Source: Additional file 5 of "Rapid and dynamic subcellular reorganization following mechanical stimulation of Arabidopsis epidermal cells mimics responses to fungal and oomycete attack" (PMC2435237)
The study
The authors touch the surface of living Arabidopsis thaliana cotyledon epidermal cells with a fine glass or tungsten microneedle and film GFP-tagged cell components, to test whether physical pressure, such as an invading fungus or oomycete exerts, could be a signal that plant cells detect.

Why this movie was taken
It is the microtubule part of the touch experiments. The plant expresses TUA6-GFP (GFP-tagged alpha-tubulin, green), which reports microtubules and other GFP-tubulin in the cell. Single panel, confocal; each image is a projection of five optical sections through the cortical cytoplasm under the outer epidermal wall. A tungsten needle (tip 1–2 µm) comes in from top centre; it blocks the view behind it and appears as a V-shaped shadow, with a line of reflected light at its tip that is not GFP. Filming starts just before contact and ends 1 h 17 min later, with about 30–40 s between most images; playback is about 200 times real time. No clock or scale bar is visible in the two frames supplied.

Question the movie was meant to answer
Does the distribution of GFP-tubulin or the microtubule array change after the needle touches the cell, and if so, when, where and how?

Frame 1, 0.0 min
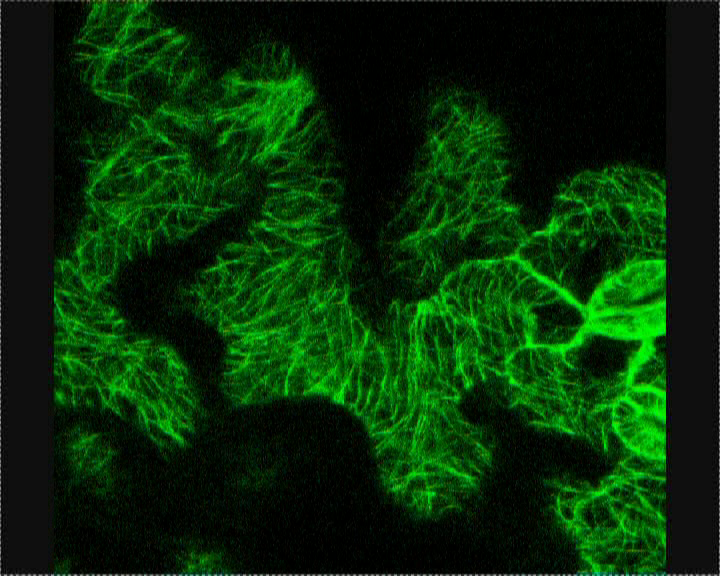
The cotyledon epidermis is a sheet of lobed, jigsaw-shaped pavement cells interspersed with stomata. Each pavement cell keeps a thin layer of cytoplasm against its outer wall, pressed there by a large vacuole, and the TUA6-GFP in this layer marks cortical microtubules just beneath the plasma membrane. From other work, these polymers constantly grow and shrink, exchanging subunits with a soluble tubulin pool, and guide cellulose deposition; their alignment also responds to wall stress. The needle asks whether local pressure, like that of a penetrating pathogen, alters this array or the distribution of its tubulin.

At the start the arrays look intact. Long, fine microtubules run roughly parallel across the narrower parts of the large central pavement cell and spread into more varied orientations in its lobes, with no obvious focal accumulation of tubulin such as a response to touch might produce. The guard cells and the cell borders near them are brighter, probably because more labelled cytoplasm lies in the sampled depth, so this is not evidence of a response. Dark areas may be cell surface outside the shallow projection, and the gap at top centre could also include needle shadow, so they do not show microtubule loss. No contact is evident, making this the baseline.

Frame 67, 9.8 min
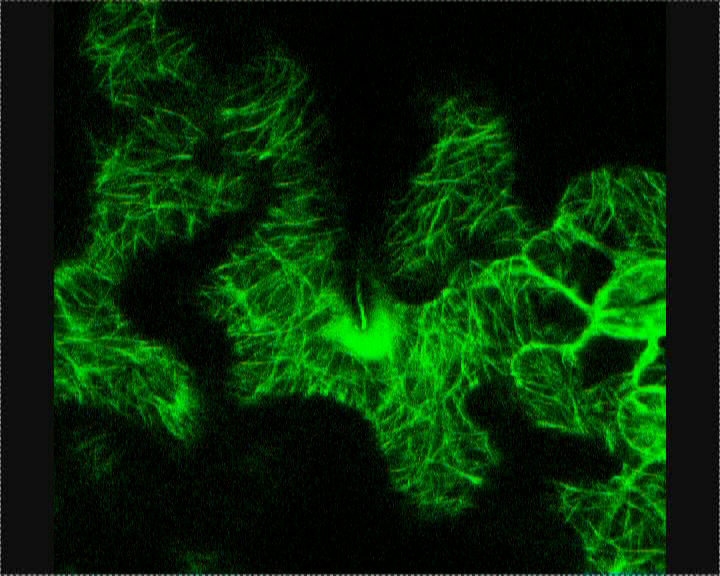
The touched pavement cell is concentrating GFP-tubulin beneath the needle. The tip reaches its narrow central region by about 1.6 min, although exact contact cannot be judged. Little gathers there until a small patch becomes clear near 6.5 min; this expands sharply by 8.2 min and persists, somewhat broader, at 9.8 min. That delay, with the tip nearly stationary, favours a cellular response over reflection or immediate displacement, though increasing pressure could contribute.

The patch is diffuse, without resolvable filaments, so it probably contains soluble tubulin in cytoplasm gathering at the site, perhaps with subunits released by local depolymerization. Dense short microtubules hidden in the glare remain possible. In other plant cells, actin-driven transport brings cytoplasm to pathogen penetration sites.

Around the patch, the once nearly parallel microtubules become more crisscrossed, but the cell retains an extensive array, arguing against wholesale collapse. Neighbouring cells form no comparable lasting patch, so the strongest response is local to the touched cell.

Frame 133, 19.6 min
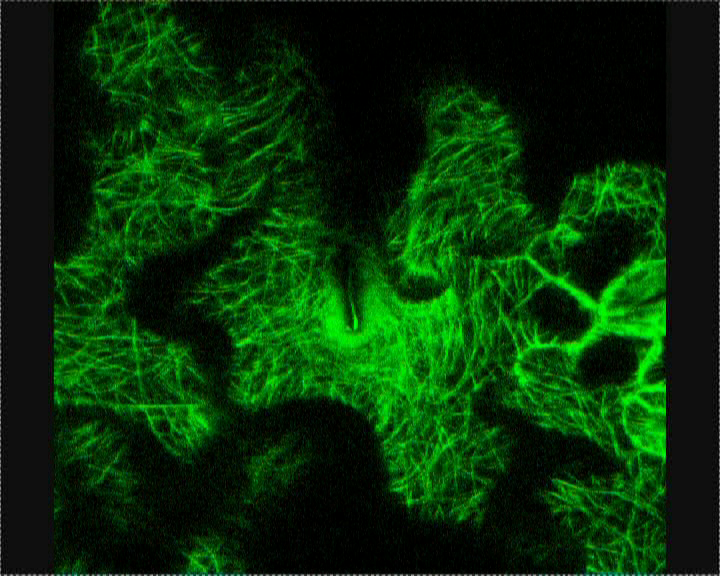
The touched pavement cell is keeping GFP-tubulin at the contact site but holding it less tightly. The compact patch lasts through about 14.7 min, then its intense core shrinks; by 19.6 min a weaker, broader halo surrounds the tip and extends into the cell toward the stomata. Because it persists around a nearly stationary needle, the cell probably still maintains a local cytoplasmic aggregate while labelled tubulin spreads from it or re-enters polymer. Focus has also shifted, as newly visible neighbouring cell surfaces show, so part of the dimming and broadening may be optical.

Beside the halo, many fine microtubules lie close together over a diffuse background. The array therefore persists nearby, but filaments are still hard to resolve right at the tip, consistent with local depolymerization without proving it. The adjacent lobe across the narrow gap brightens at its near edge from about 16.4 min; with focus changing, this is only weak evidence that the response reaches beyond the contact site.

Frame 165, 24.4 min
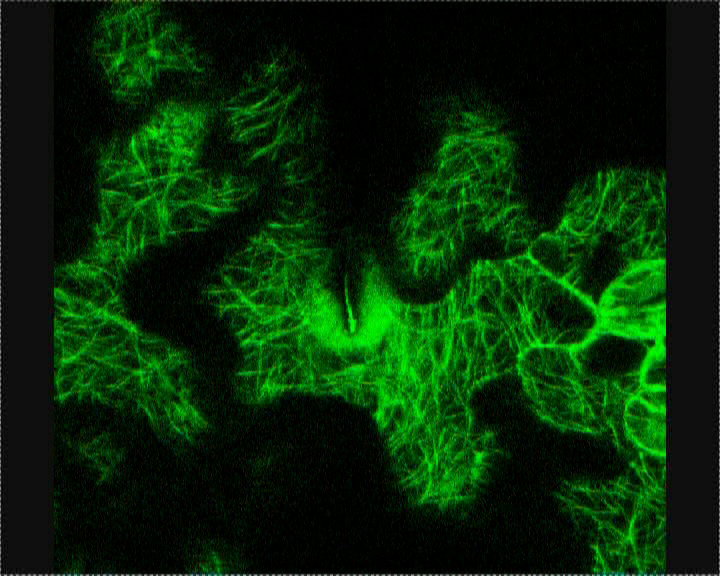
The touched pavement cell is gathering GFP-tubulin around the needle again, so the loosening noted at 19.6 min was temporary rather than the start of steady dispersal. The patch regains a strong core by 21.3 min, widens through 22.0–22.7 min, and at 24.4 min forms a broad collar around the tip. Meanwhile the diffuse signal toward the stomata thins, leaving individual microtubules clearer there. Cytoplasm carrying soluble tubulin has probably moved back to the contact site, although shifting focus, which also removes parts of neighbouring surfaces, could contribute.

The collar still shows no resolvable filaments, while a crisscrossed array persists just outside it, so any depolymerization is probably confined to the contact zone.

A neighbouring cell develops a diffuse bright mass at 20.4 min that changes into a streak and largely disperses by 24.4 min. This is probably moving cytoplasm; its distance from the needle and short life give little reason to call it a touch response. The adjacent lobe's bright edge also fades, further weakening the case for a spreading response.

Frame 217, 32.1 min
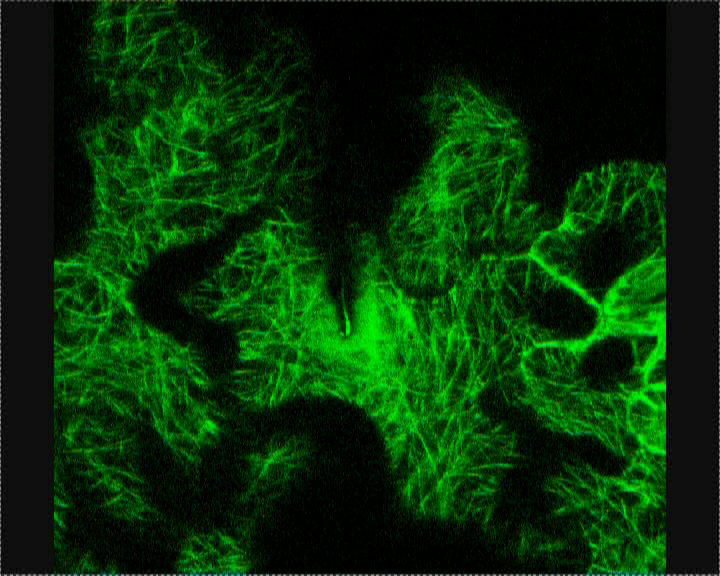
The touched pavement cell keeps GFP-tubulin at the contact site, but the accumulation is being remodelled rather than simply growing. The collar stays compact to 25.7 min, loosens slightly at 26.9, swells into its broadest ring at 28.2, then shifts toward the stomatal side. By 32.1 min it is weaker and lopsided: the stomatal flank holds about twice as much diffuse signal as the opposite flank, which has thinned but not emptied. The needle tip barely moves, so this is probably cytoplasm streaming into and out of the aggregate, carrying soluble tubulin. Focus also changes by 32.1 min, exposing more of the neighbouring surfaces, so some of the final dimming may be optical.

Individual microtubules remain hard to resolve in the brightest zone, still consistent with local depolymerization. As the signal thins at its edges, short filaments become visible close to the patch; they could be regrowing or simply unmasked. On the flank away from the stomata, microtubules that ran obliquely and nearly parallel at the start now point in many directions, so array order as well as tubulin distribution has changed there, though haze and focus limit how closely this can be followed. Neighbouring cells form no comparable lasting aggregate, so the accumulation remains local.

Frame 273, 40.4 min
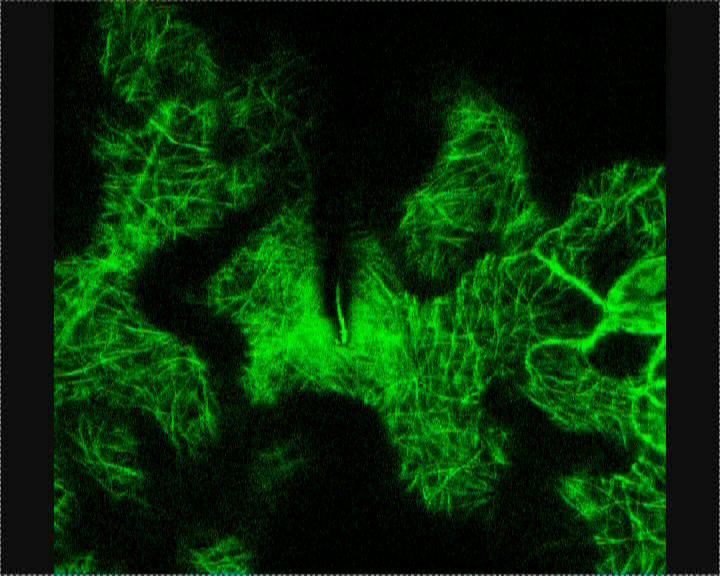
The touched pavement cell keeps cytoplasm rich in GFP-tubulin at the contact site but evens out its distribution across the needle. The lopsided mass first extends along the stomatal flank at 33.4 min, then breaks into patches at 34.9, with a small one appearing on the opposite flank. It surrounds the tip again by 36.3–37.6, and by 40.4 it reaches well into the lobe away from the stomata while the stomatal flank keeps nearly as much, against about twice as much at 32.1. The thinning of the opposite flank was therefore temporary. The cell is probably still streaming cytoplasm around the contact point, which is not quite fixed: the tip creeps slowly toward the cell's lower margin.

As the haze leaves the outer part of the stomatal side, distinct microtubules show there, while those in the newly filled lobe become harder to resolve. This favours masking by soluble tubulin over lasting depolymerization across these flanks; the tip itself remains unresolved. Focus shifts again by 40.4 min, shrinking the neighbouring surfaces, and may exaggerate the contrast. A neighbour's diffuse brightening at 40.4 is too brief to count as a spreading response.

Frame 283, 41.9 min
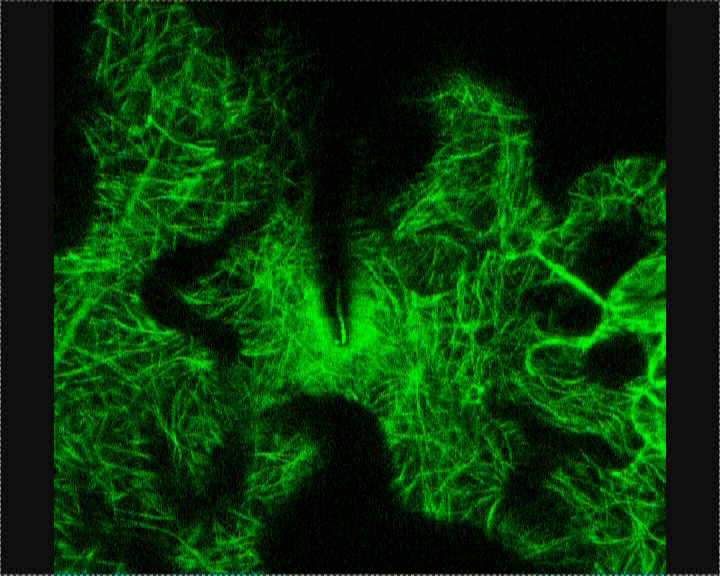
The touched pavement cell draws its GFP-tubulin back into a more even halo around the needle, so the spread into the lobe away from the stomata was another temporary excursion. At 41.2 min the haze is still heaviest in that lobe and the stomatal flank has thinned; by 41.9 the lobe has cleared enough for its individual microtubules to show, and the stomatal flank close to the tip is dense again. The lobe's array was therefore probably masked by cytoplasm carrying soluble tubulin rather than lost. The plane also shifts abruptly at 41.9, widening the visible surfaces of neighbouring cells, so part of this clearing may be optical.

Filaments remain unresolved only in the zone right around the tip, where local depolymerization is still possible. A short distance toward the stomatal side, a small bright focus appears by 41.2, and by 41.9 microtubules seem to converge on it. It may be overlapping filaments or a small pocket of cytoplasm, and too little time has passed to call it reorganization. Neighbouring cells show ordinary arrays without focal accumulation.

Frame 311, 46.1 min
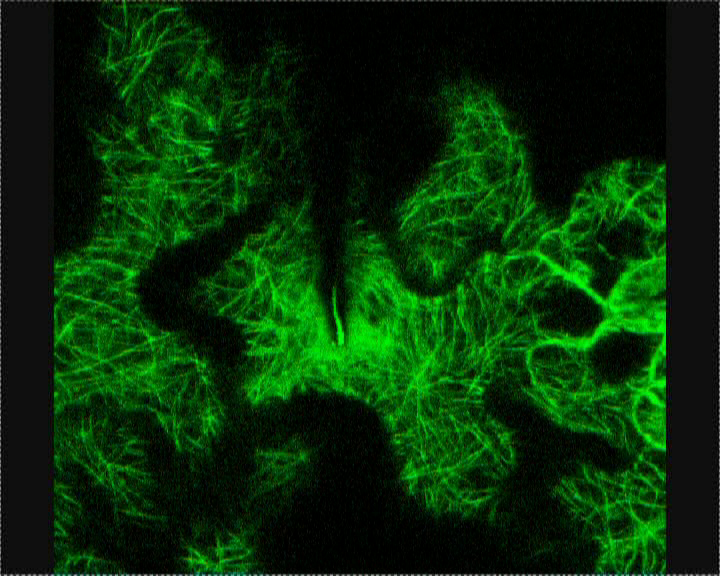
The touched pavement cell holds its GFP-tubulin around the needle throughout, but the aggregate thins and changes shape. Most of the dense signal sits on the stomatal flank from 42.7 to 44.7 min, then by 46.1 it forms a lower band just beneath the tip and to both sides. Separate filaments now show closer to the tip on both flanks, so cytoplasm rich in soluble tubulin was probably masking many of them. Only the narrow zone at the tip stays unresolved and could still be depolymerized.

The small focus toward the stomata lasts the whole interval, with microtubules fanning out from it more clearly. That weakens my earlier suggestion of a passing pocket of cytoplasm and favours a real local arrangement. Plant cells lack centrosomes, so it may be clustered nucleation or bundles crossing; its offset from the tip leaves any link to touch uncertain.

Neighbours show only brief streaks, including a mass beside the stomata at 45.3 min, probably streaming cytoplasm. Their shrinking surfaces reflect drifting focus, not microtubule loss.

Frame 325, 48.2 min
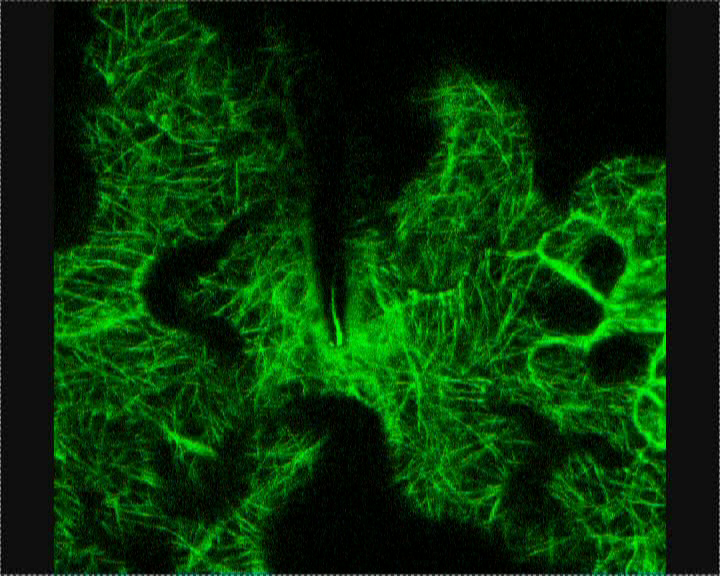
The touched pavement cell keeps its GFP-tubulin aggregate at the contact site but pulls it in and then redistributes it. The band beneath the tip contracts by 46.8 min to a compact mass toward the stomatal side, which holds through 47.9. By 48.2 it spreads along that flank, with an arm running down the cell's lower margin, while the opposite flank shows more separate filaments. With the needle nearly still, this again suits streaming cytoplasm carrying soluble tubulin. The tip zone stays unresolved.

The microtubule focus toward the stomata is clear until 47.9 but less distinct at 48.2, as the plane shifts again, so its loss cannot be claimed.

The plane change at 46.8 fills the gap between the touched cell and the adjacent lobe with ordinary microtubules, confirming that this dark strip was unsampled surface. Parallel microtubules in the touched cell reach that border and end there in bright points, probably where they turn down the side wall. Neighbours show only brief streaks, so the lasting response remains local.

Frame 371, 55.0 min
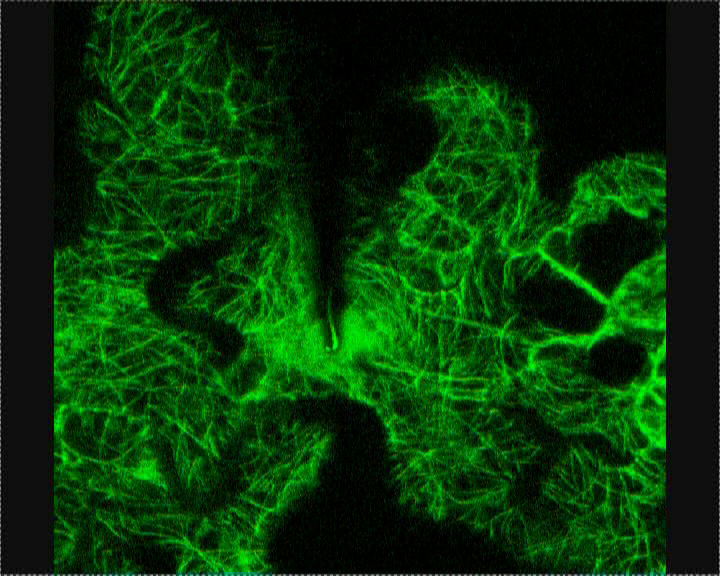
The touched pavement cell is still sending GFP-tubulin to the needle, and over this interval the aggregate re-forms on both flanks. The stomatal-side spread and its arm along the lower margin fade by 49.4 min. The signal then tightens around the tip by 50.4, and from 51.6 builds mainly toward the stomata. By 55.0 it also reaches into the lobe away from the stomata, making a broad two-sided mass. The tip has crept closer to the cell's lower margin and the aggregate stays beside it, as expected if cytoplasm streams toward the current contact point; filaments at the tip remain unresolved.

A long, straight element appears by 50.4 between the stomatal border and the contact region and persists to 55.0. From about 51 a second one runs from near the tip into the cell. They may be microtubule bundles, or cytoplasmic strands feeding the aggregate; tubulin label alone cannot separate these. The microtubule focus toward the stomata is visible again from 49.4 to about 51.5 and lost by 53.7, so it lasted roughly 10 minutes, long enough for either clustered nucleation or slowly changing overlaps.

Ring-like arrays in neighbours at 55.0 coincide with a focus shift and are not evidence of spread.

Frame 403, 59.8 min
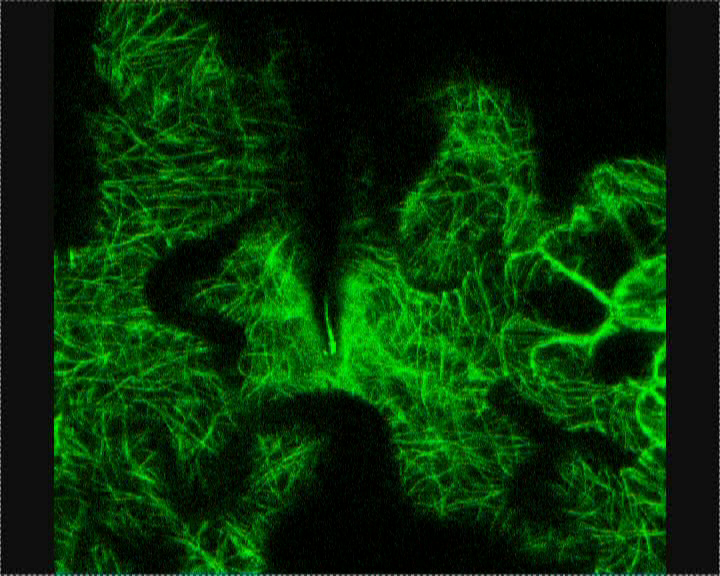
The touched pavement cell keeps GFP-tubulin at the needle but cycles it through another round of gathering and spreading. The two-sided mass tightens by 56.6 min into a dense body beneath the tip and along the stomatal flank. It loosens at 57.4, extends mainly into the lobe away from the stomata at 58.1, then thins there by 59.0 as signal spreads below the tip toward the stomata. At 59.8 the haze is weaker and lies mostly on the stomatal flank. These reversals within about a minute again suit streaming cytoplasm rather than steady growth or loss of polymer, although a focus shift may add to the final dimming.

As the haze clears from the lobe, its microtubules reappear in a new direction: they run mainly across the cell toward its lower margin, roughly 45° from their oblique course at the start. In the touched cell's lower lobe too, the dominant direction has turned by 57.7 min, to lie crosswise. An untouched neighbour gains a dominant direction over the same period, so this slow reorientation cannot be credited to the needle.

The long straight element from the stomatal border is gone by 56.6, while microtubules around it remain. This modestly favours a mobile cytoplasmic strand over a stable bundle. Neighbours form no lasting accumulation.

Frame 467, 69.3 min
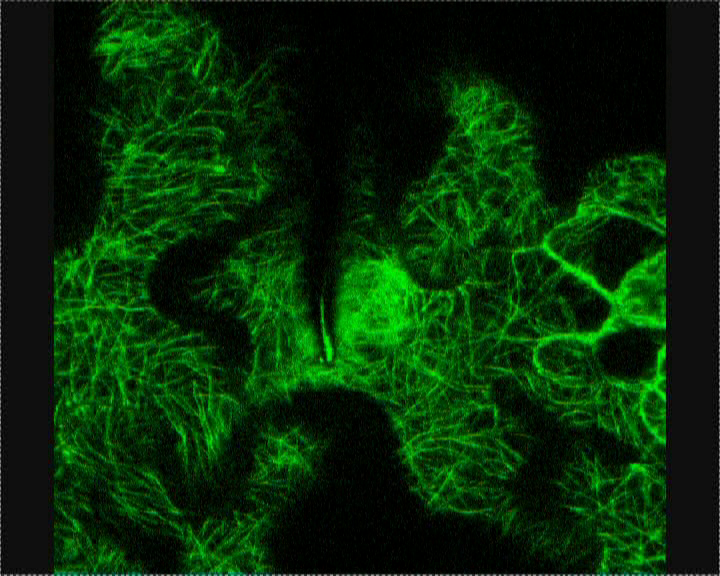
The touched pavement cell is still cycling GFP-tubulin through the contact region, and although the total gathered there has fallen well below its level during the first 40 minutes, it ends as a dense, sharply bounded body. Signal gathers on the stomatal flank by 61.4 min, draws in against the tip through 62.9–64.5, then thins at 66.1, when filaments reappear there. It is weak on both flanks at 67.6. By 69.3 a rounded mass sits beside the needle shaft, reaching the adjacent lobe's border, with only a faint band left under the tip.

Its arrival in under two minutes fits delivery of cytoplasm better than local depolymerization. The rounded outline could mean a thick pocket of cytoplasm, or perhaps cytoplasm around a nucleus just below the cortex; nuclei move to penetration sites in other plant cells. No dark nuclear interior is clear, so this is a guess.

The array has not collapsed: crisscrossed microtubules surround the mass, and on the opposite flank microtubules are again fairly parallel, in the newer direction across the cell. Order lost there earlier has therefore been rebuilt while the needle stayed in place. Neighbours form no comparable accumulation.

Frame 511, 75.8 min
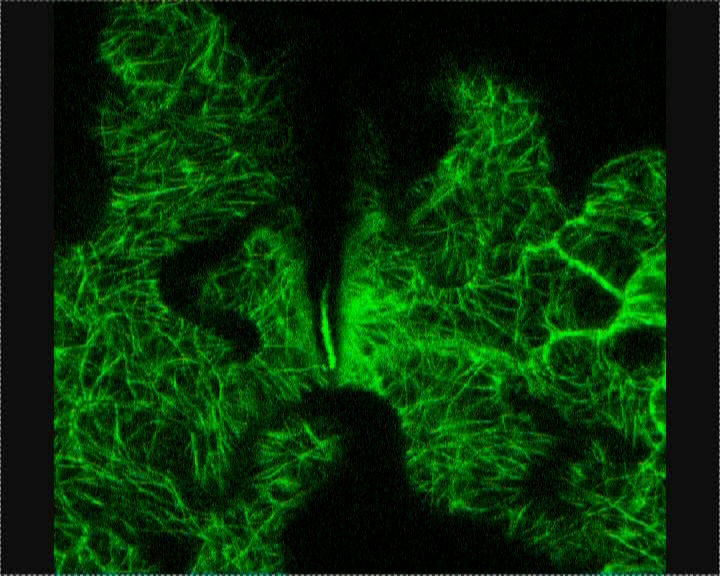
The touched pavement cell breaks up the rounded mass beside the needle shaft and then gathers GFP-tubulin again nearer the tip. At 70.3 min the mass loosens, with curving filaments visible through it, and by 71.5–72.5 it has become a haze along both flanks, briefly dense at 71.9 along the lower margin on the side away from the stomata. Because it frays in place rather than moving off intact, my guess of a nucleus is weaker, although one could have sunk below the sampled layer. A pocket of cytoplasm rich in soluble tubulin fits better.

The haze lingers on the flank away from the stomata at 73.6, then a compact mass forms on the stomatal flank at 74.8 and stays pressed against the needle at 75.8. Fine filaments now splay from its edge toward the stomata, possibly microtubules oriented toward the contact site, or existing ones emerging from the haze; one image cannot decide.

More than an hour after contact, the cell therefore still directs cytoplasm to the needle, although the tip has slid much of the way to the cell's lower margin. The surrounding array persists. Neighbours' widening surfaces from 73.6 reflect focus, and they show no comparable accumulation.

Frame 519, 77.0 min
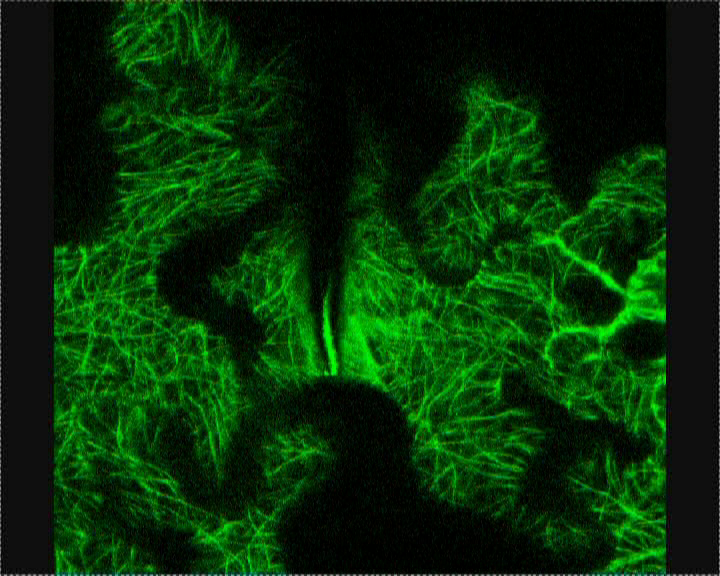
The touched pavement cell is still holding GFP-tubulin against the needle as filming ends, now in a much smaller wedge close to the tip on the stomatal flank. The tip now lies at the cell's lower margin, so little of this cell remains beneath it; the sliding contact point and the needle's widening shadow may account for part of the decline. At 76.4 min the diffuse band that reached toward the stomata sharpens into a long, straight strand from the contact region to the stomatal border. By 77.0 it is no longer distinct, while crossing microtubules show clearly along its path. This resembles the element seen at 50–55 min and favours a transvacuolar or cortical strand of streaming cytoplasm over a stable bundle, although a focus shift could help hide it.

The filaments splaying from the mass at 75.8 do not persist as a distinct fan, so lasting orientation toward the needle is not supported. A weaker haze remains on the opposite flank, and the tip itself is still unresolved, leaving local depolymerization possible but unproven. After 77 minutes, the response remains a local, mobile but weakened accumulation within an extensive microtubule array, with no comparable lasting accumulation in neighbours.

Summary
Arabidopsis pavement cells keep a thin cortical cytoplasm in which microtubules exchange subunits with soluble tubulin. At 0 min, TUA6-GFP shows largely parallel microtubules across the touched cell's narrower parts and no focal accumulation. The needle reaches the cell by about 1.6 min; a clear tubulin patch appears near 6.5, expands by 8.2 and forms a collar around the tip at 24.4. The cell keeps this accumulation for over an hour while remodelling it: it loosens near 19.6, regathers by 21.3, leans to the stomatal flank at 32 and evens out by 40, becomes a band at 46.1, thins to a haze at 59.8, forms a rounded mass at 69.3 and ends as a small wedge at 77.0. It is largest at about 14–38 min and far weaker after 65, while neighbours do not dim to match. Haze repeatedly clears to reveal filaments, so streaming cytoplasm carrying soluble tubulin probably explains much of it, with local depolymerization possibly contributing. The array survives but loses parallel order as the patch forms, and one flank later regains order in a new direction. Neighbours form no comparable lasting accumulation. Drifting focus affects some brightness changes.

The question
Partly. GFP-tubulin distribution clearly changes: the touched cell accumulates diffuse tubulin at the needle within about 5 min of apparent contact (6.5–8.2 min), and a remnant is still there at 77.0. Frames at 24.4, 46.1, 59.8 and 77.0 show this against the 0.0 baseline. The array changes too. Beside the tip, parallel order holds for the first 5 min with the needle in place, then falls as the patch forms. On the flank away from the stomata it is nearly lost by 30–36 min and rebuilt by 60–66, turned by roughly 45°. An untouched neighbour also changes its dominant direction over the hour, so the slow turn cannot be called touch-induced. Filaments stay unresolved at the tip, consistent with local depolymerization, but glare, haze and needle shadow could hide polymer. At pathogen contact sites, local depolymerization, radial arrays or little change are all reported, depending on the species (PMC9779068). In an untouched cotyledon from the same study, diffuse strands also sweep past microtubules, so streaming itself is not the response; its concentration at the needle is. Without a cytoplasmic marker, this cell cannot separate depolymerization from gathered cytoplasm.

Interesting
1. The accumulation gathers, spreads and redistributes between flanks within one to a few minutes. The cell may repeatedly renew cytoplasmic delivery rather than build a fixed deposit. Moderately sure; focus contributes. Test: image cytosolic mCherry and an actin marker together, with and without latrunculin.

2. The tip slides slowly relative to the cell, from mid-cell at 24.4 min to its lower margin at 77.0, and the accumulation stays beside it. The cell may track the current pressure site. In a companion recording where the contact point crosses the epidermis, diffuse tubulin also gathers first beside the needle in one cell and then under the tip in the adjoining lobe. Sure of the shift, moderately of tracking. Test: hold, withdraw or relocate a force-controlled needle.

3. Microtubules fan from a small focus on the stomatal side for about 10 min (41–51 min), clear at 46.1. This could be clustered nucleation or crossing bundles. Low confidence, and its link to touch is unknown. Test: image EB1 comets and a gamma-tubulin complex marker in touched and untouched cells.

